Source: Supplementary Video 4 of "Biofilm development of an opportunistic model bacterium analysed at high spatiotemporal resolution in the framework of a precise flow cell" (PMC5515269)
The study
The authors built a flow cell with two inlets, a hyperbolic expansion and one outlet, and filmed Pseudomonas putida OUS82 on its glass coverslip under defined flow at 24 °C in M9 medium.

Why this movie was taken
It is one of four, each at a different flow rate; this one is 4.0 ml/h per inlet, the highest. The bacteria express GFP constitutively (green). The 36 panels are separate fields, each about 213 µm wide: positions 1 (right, upstream) to 12 (left, downstream), with three adjacent areas a, b, c in rows. Flow runs right to left; along the expansion (positions 3 to 10) it slows about threefold. Panels are taken to be maximum projections of 16-slice confocal stacks, as in the paper's figures. Clock zero is the start of 30 min static inoculation, then flow begins. Imaging cycles about every 10 min; printed clock 0 h 10 min to 12 h 50 min; some cycles appear to be missing. Scale bar 100 µm.

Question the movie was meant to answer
How do the amount and arrangement of bacteria on the surface change over time at this flow rate, and do they differ between positions?

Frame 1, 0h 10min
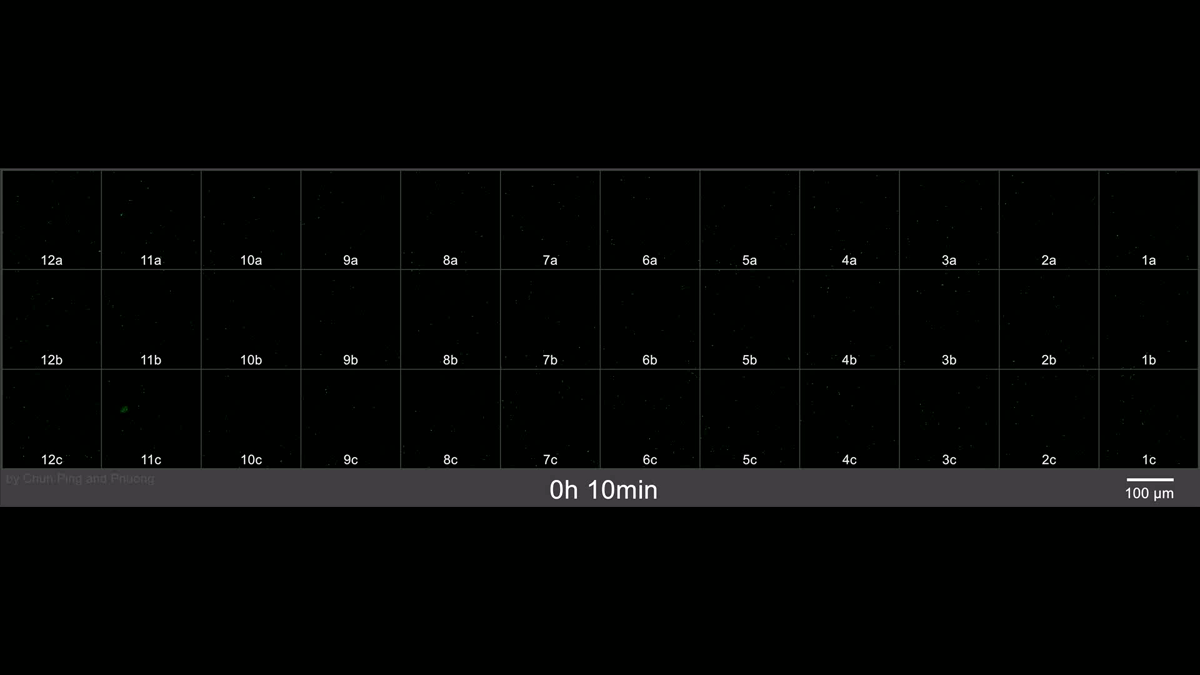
Pseudomonas putida is a rod-shaped soil bacterium that swims with polar flagella and settles on wet surfaces. In other studies of the species, the large adhesin LapA anchors cells to the surface while c-di-GMP is high. When c-di-GMP falls, as in starvation, the protease LapG cuts LapA loose and cells disperse. Between those events, attached cells divide into microcolonies, and flow both feeds them and pulls on them. Because GFP is made constitutively, its signal reports where cells are and roughly how much biomass has built up, not a switch in gene expression. The experiment asks how attachment, growth and loss balance at the highest flow rate, and whether the roughly threefold slowing along the expansion, which changes shear and nutrient delivery, shifts that balance.

At 10 min the system is still in static inoculation, so no shear is acting yet. The glass carries only scattered, faint specks, probably single cells or pairs, in fields from position 1 to 12, with no clear upstream-downstream trend. One larger bright patch in 11c is probably a clump that arrived with the inoculum, since ten minutes is too short to grow one. A single frame cannot separate anchored cells from those swimming or resting near the glass; the onset of flow will test that.

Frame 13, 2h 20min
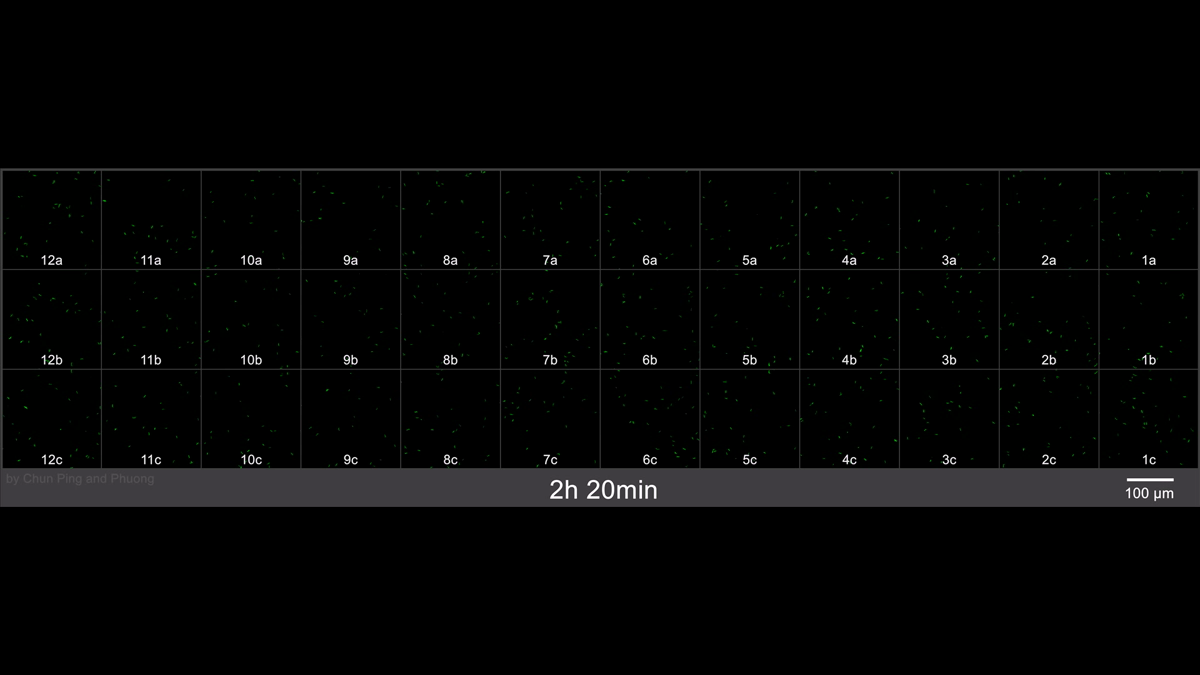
The cells that settled during inoculation are now holding on under flow and have started to grow. The clump in 11c sat unmoved at 20 min but was gone by 40 min, after flow had started, so the current probably carried it off. Only about a third of the specks seen at 10 min are still there at 40 min, so many early ones were probably not yet anchored. From 40 min onward, by contrast, more than eight in ten cells keep their places against the current from one frame to the next, in fields such as 7b and 6c and across the chamber, as expected if adhesins such as LapA hold them.

These founders brighten gradually, most clearly after 1 h 20 min, and by 2 h 20 min many are longer or sit as close pairs. Many of the cells that become visible in this period show a faint signal at the same spot as early as 40 min, so much of the apparent gain in cell number is founders brightening rather than new arrivals. They are probably leaving lag phase in fresh M9, elongating and making their first divisions. Fuller GFP production and maturation in well-fed, oxygenated cells could add to the brightening, so it cannot be read as biomass alone. Growth seems similar from position 1 to 12; flow speed has not yet produced a clear difference.

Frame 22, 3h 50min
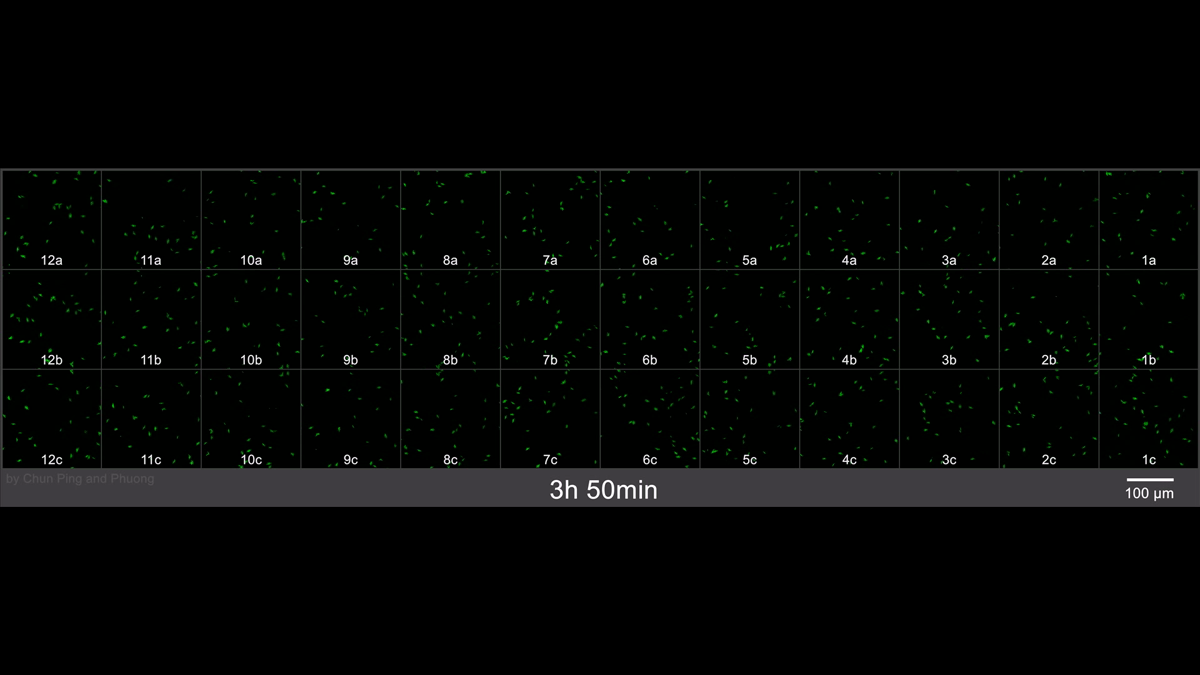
The attached founders are now growing in place into tiny clusters, and growth, rather than new settlement, is the main way biomass is increasing. In fields such as 7b, 7c and 6c, nearly the same pattern of cells persists: across the chamber about 96% of the cells visible at 2 h 20 min are still at the same spot at 3 h 50 min, and most of those present at the end were there at the start, while many specks become broader, longer or paired. Daughters are therefore probably staying beside their mothers, held by LapA-type adhesion despite the highest flow. Individual divisions are too small to resolve here.

The signal rises slowly until about 3 h, then climbs steadily by roughly a fifth to a quarter in each ten-minute step after 3 h 10 min, with no sudden jump. The cells are probably entering exponential growth. A gain of more than 2.5-fold in 50 min is faster than one would expect from division alone for cells in minimal medium at 24 °C, so GFP accumulating in each cell probably adds to it.

Positions 1 to 12 still brighten together. Nutrient supply and shear therefore do not yet visibly separate them; uneven founder density explains most field-to-field differences.

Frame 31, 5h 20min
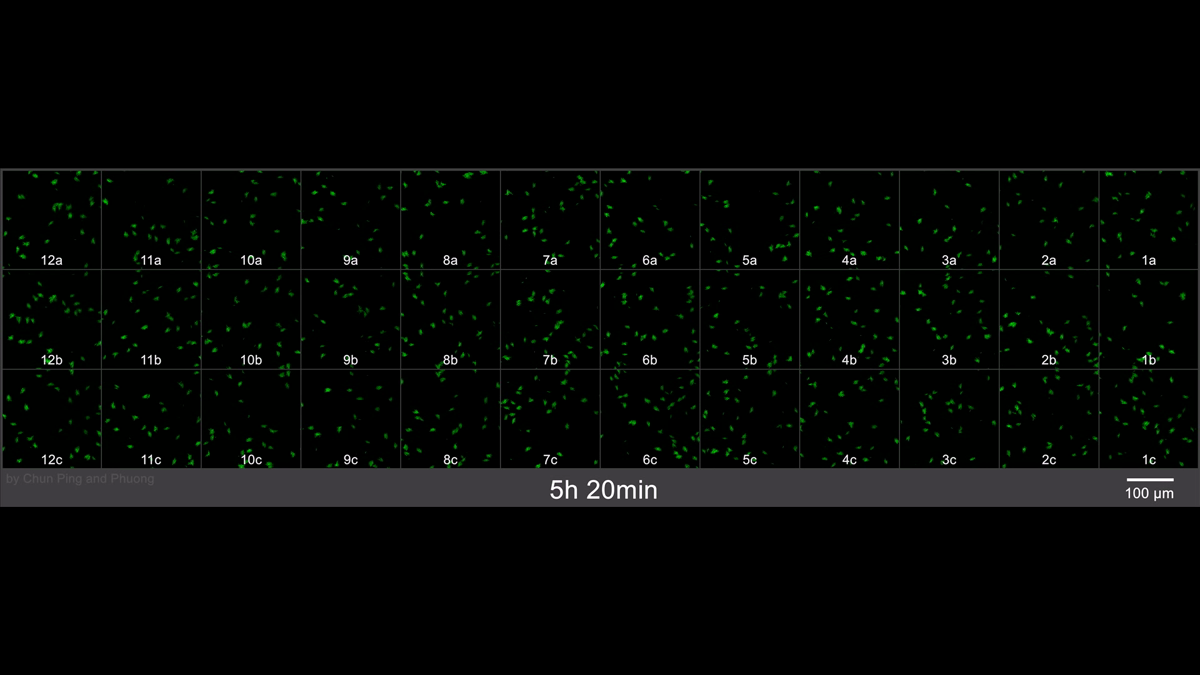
The attached founders are growing into small, separate microcolonies, each probably a clone of a few cells. In 7b, 7c and 6c nearly every founder of 3 h 50 min is still in place at 5 h 20 min, but broader and often lobed. Some close neighbours in 7b now almost touch. Empty glass remains mostly empty, so division in place still outweighs new settlement. A few faint new specks may be fresh arrivals or shed daughters, but they have not persisted long enough to tell.

The colonised area widens gradually through the whole interval and slightly more than doubles in these 90 min, with a doubling time of roughly 75 to 80 min. The GFP signal rises alongside it without a fall, so the brightening now tracks growth fairly well, although a projected signal is still not a direct measure of biomass.

The clusters spread without obvious downstream tails, suggesting that adhesion keeps most daughters local despite shear. Positions 1 to 12 gain biomass similarly; sparse fields such as 1b stay sparse, because they began with few founders.

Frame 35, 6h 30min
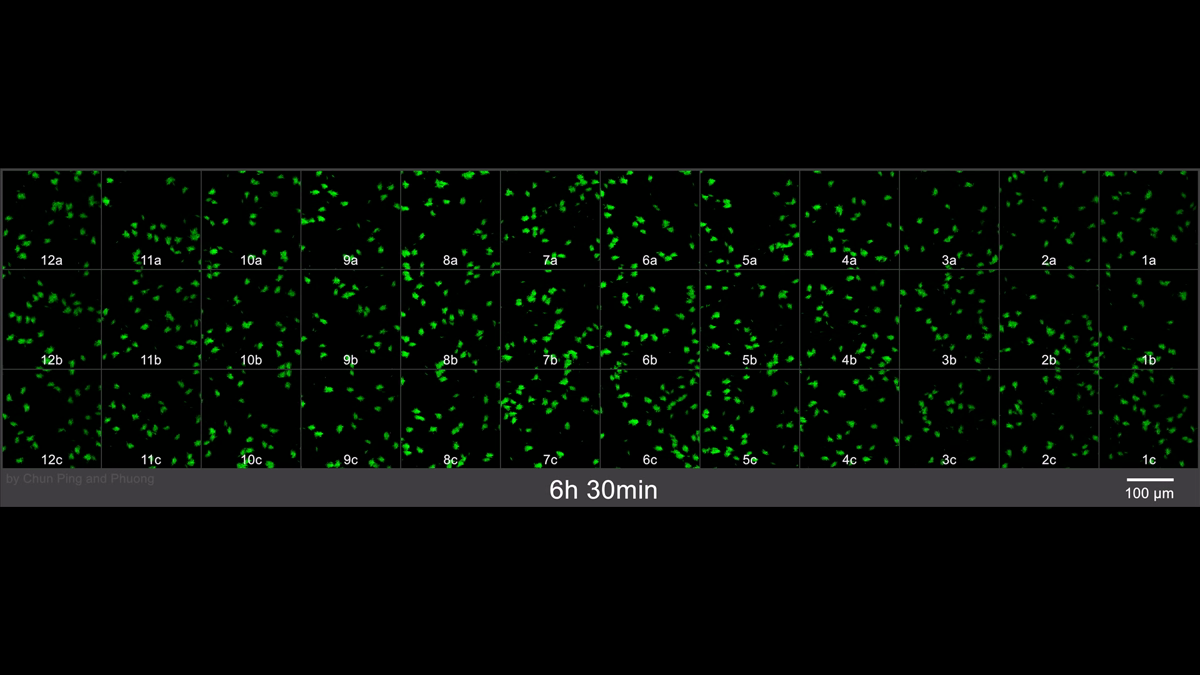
The microcolonies are still expanding by division in place, and the closest neighbours are now beginning to merge. In 7b and 6b nearly every cluster of 5 h 20 min can be found at the same spot, only slightly larger by 5 h 50 min but clearly broader and more lobed by 6 h 30 min. The chain of clusters at the lower edge of 7b has become almost continuous. Daughters probably push outward over the glass while adhesion keeps them attached, so clonal patches meet where founders settled close together. Most open glass stays bare, and no widespread detachment is visible.

For the first time positions differ: GFP rises most in about 4 to 9 and less toward both ends, although clusters there grow too. Flow slows steadily from 3 to 10, so shear or delivery alone would not predict a mid-chamber peak. The jump came within an unsampled 40 min and outpaces the widening; some thickening is possible, but focus or detection probably contributes, so this is not yet a clear growth difference.

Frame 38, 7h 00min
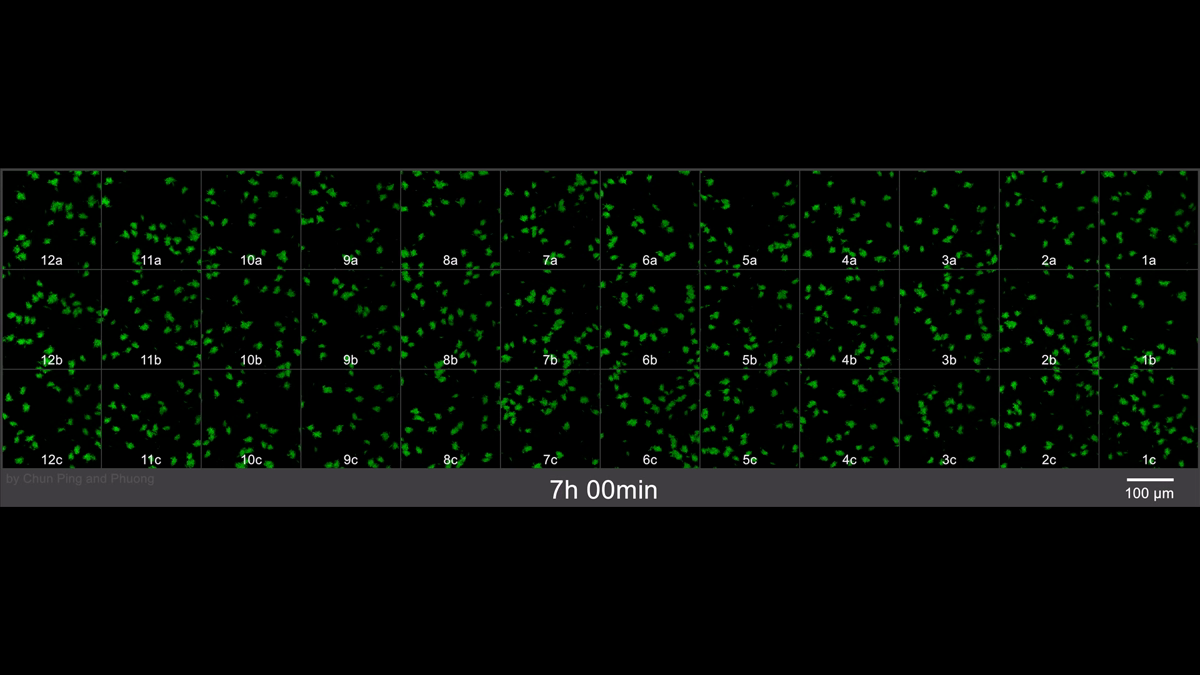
The microcolonies keep growing slowly in place, and the mid-chamber lead in biomass suggested at 6 h 30 min does not hold up. GFP in positions 4 to 9 falls within ten minutes, by 6 h 40 min, and stays lower, yet in 7b, 7c and 8b essentially every colony remains at its spot with its outline intact. Stable GFP would not normally decay that fast in living cells, and detachment or dispersal would have left gaps or shrunken colonies. The earlier peak was therefore probably focus or detection, not a local growth advantage.

By 7 h the colonies are slightly broader and more ragged, and the chain in lower 7b is still joined, as expected if daughters push outward while staying attached. Positions 12, 2 and 1 now match or exceed the middle in brightness, so no consistent effect of flow speed is visible. A few faint specks keep their places between colonies in 7b over the last 20 min; they may be shed daughters or new arrivals that have attached, but they add little biomass.

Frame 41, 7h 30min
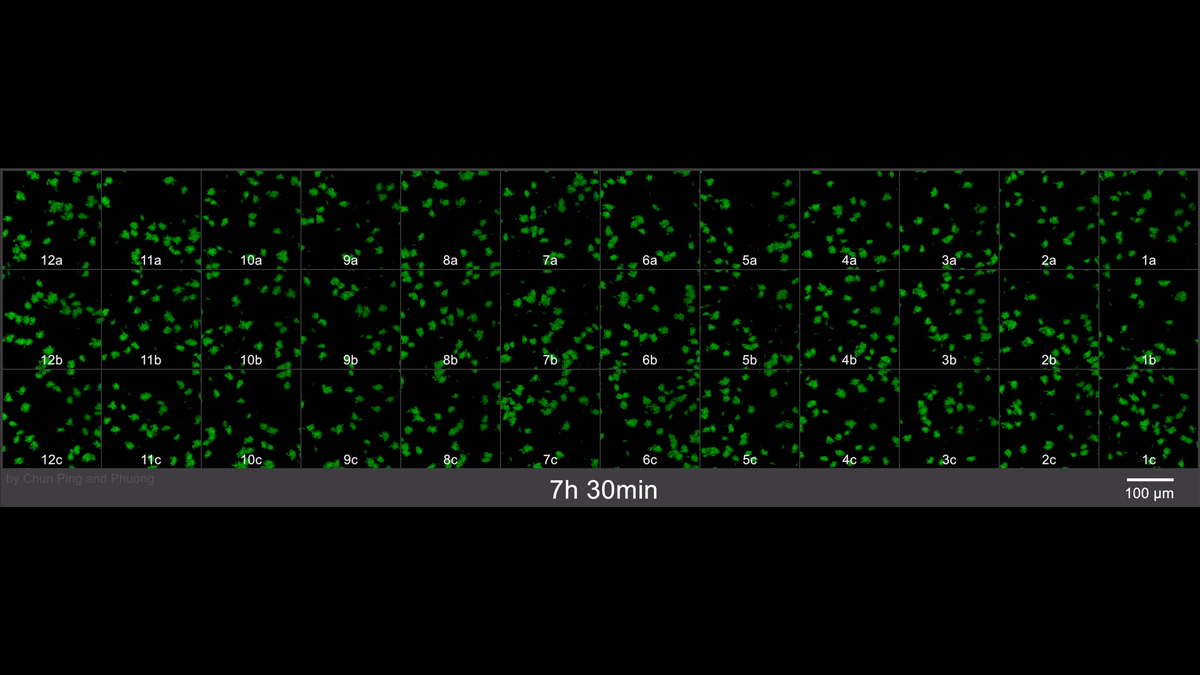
The microcolonies are still growing outward from fixed sites, in small steps over all three ten-minute intervals, with no sudden jump. In 12b and 11b each colony keeps its place while its edge broadens and becomes more jagged. Narrow points at the rim are probably rods or short files of daughters pushed onto free glass, as expected if much of the growth is still lateral, although a projection cannot show thickness. Where colonies settled close together, as in the short rows of 12b and the group beside its large central colony, the gaps are narrowing or closing.

Some neighbouring colonies in 12b and 11b stay dimmer than others at the same size. They share the same flow, so this probably reflects differences in thickness or GFP content between lineages rather than nutrient supply.

A few faint specks appear between colonies, but no colony is clearly lost. Positions 1 to 12 expand alike, so adhesion and growth still outweigh removal, and founder spacing still sets the pattern.

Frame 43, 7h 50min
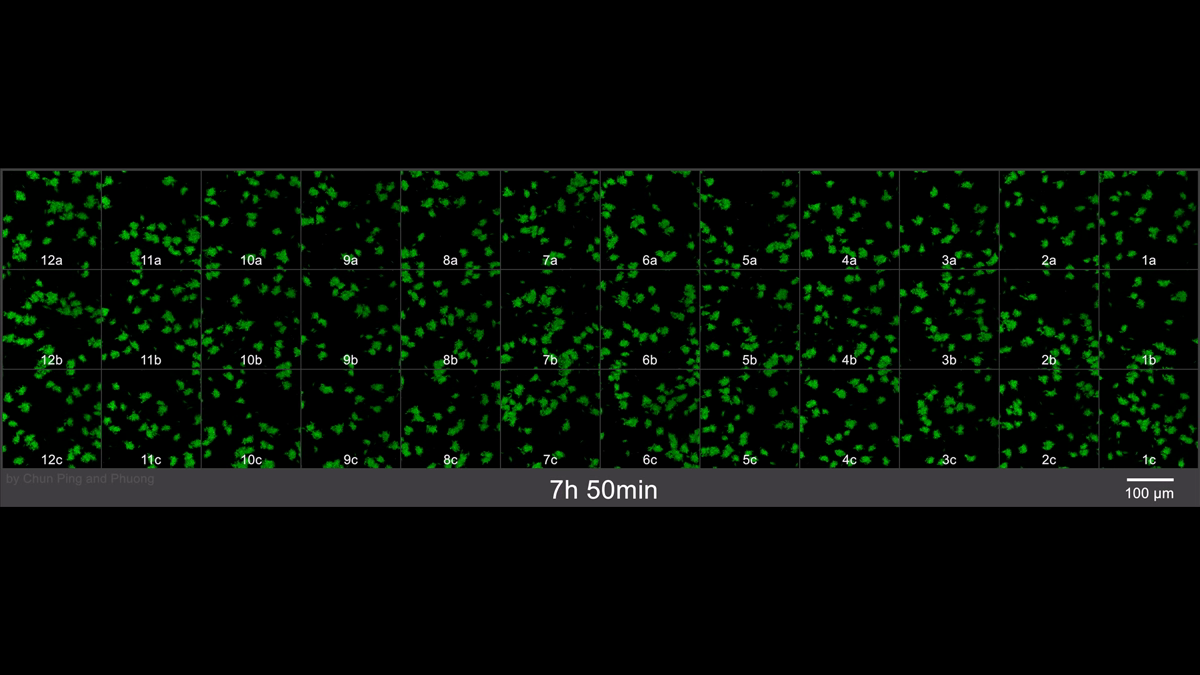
The microcolonies keep expanding in place, and where founders settled close together they are now joining into shared patches. In 12b the large central colony and its neighbour touch by 7 h 50 min, the dim group beside them fills in to a nearly continuous mass, and the short rows close most of their gaps. Each step is small, as expected if twenty minutes is only a fraction of a generation. Daughters at facing rims are probably running out of free glass, so further growth there must go sideways or upward, which a projection cannot distinguish.

The dim colonies in 12b and 11b widen along with the bright ones, so their weaker GFP signal does not mean arrested growth; they may be thinner or contain less GFP per cell.

Isolated colonies stay separate without clear downstream tails, and no colony is visibly lost. Positions 1 to 12 still advance similarly, so local founder spacing, more than flow speed, decides where merging begins.

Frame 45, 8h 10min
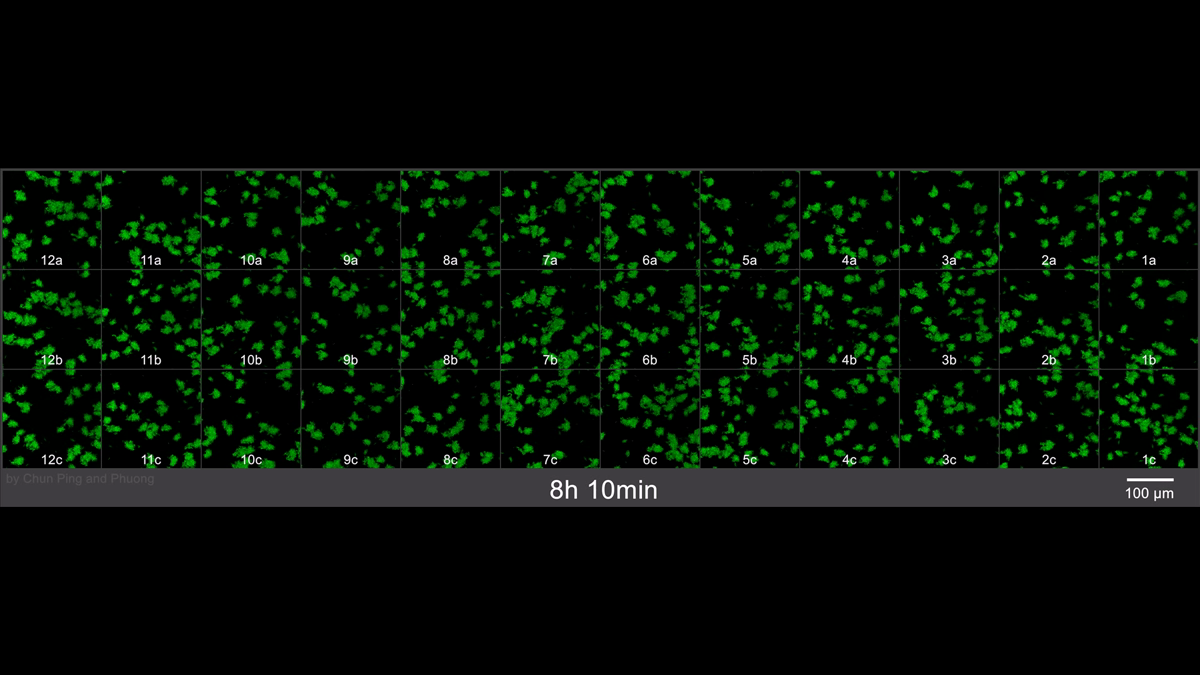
The microcolonies keep growing in place at the same modest pace, and more of the close neighbours now share biomass. In 12b the dim central group links more continuously with the colonies on its upstream side, and in the lower-left cluster of 12a the gaps narrow further. Facing rims there fill in while the colony centres stay put, so daughters are probably packing into the last free glass rather than colonies sliding together.

Rims elsewhere grow more irregular. By 8 h 10 min one colony in 11b and one in 12a extend thin, partly curved projections toward the downstream side. These may be short files of daughters, or cells attached only at one end and bent by flow. Two examples in one frame do not establish alignment with shear, since other colonies bristle in several directions.

No colony is visibly lost, and faint specks between colonies add little. Positions 1 to 12 still advance alike, so flow speed has yet to separate them.

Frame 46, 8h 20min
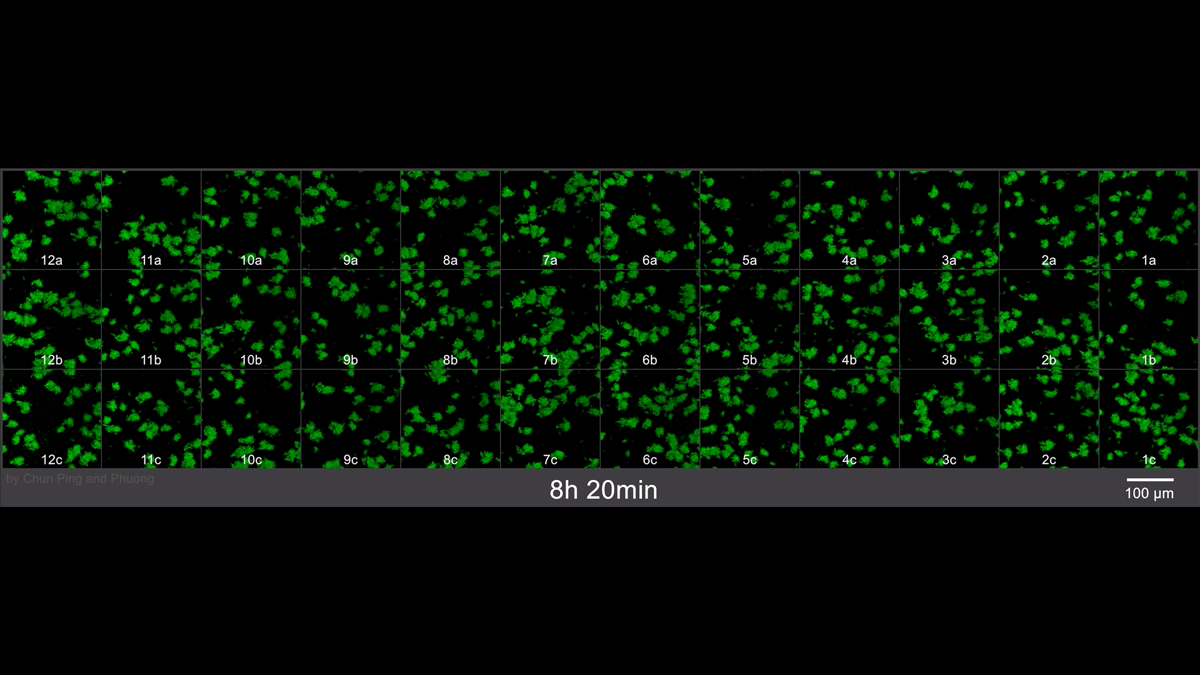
The microcolonies continue to grow outward from fixed sites, again by only a small step, as expected for a fraction of a generation. In 2b, 2c and 1c essentially every colony stays in place, while rims broaden and close neighbours fill in. The pair at the lower downstream side of 2c now looks joined, and the crowded group in 1c loses more of its gaps.

Rim cells are less settled than colony cores. One colony in upper 2b keeps a thin projection toward the downstream side, while the projection from the large central colony seems to rearrange into a small open loop. A loosely held file of daughters that bends or buckles as it grows could do this, but one interval cannot show which. Other rims still bristle in several directions.

Some specks between colonies persist and others appear or vanish, so some cells probably attach only briefly. Fast-flow positions 1 and 2 show no obvious net loss and advance much like the rest.

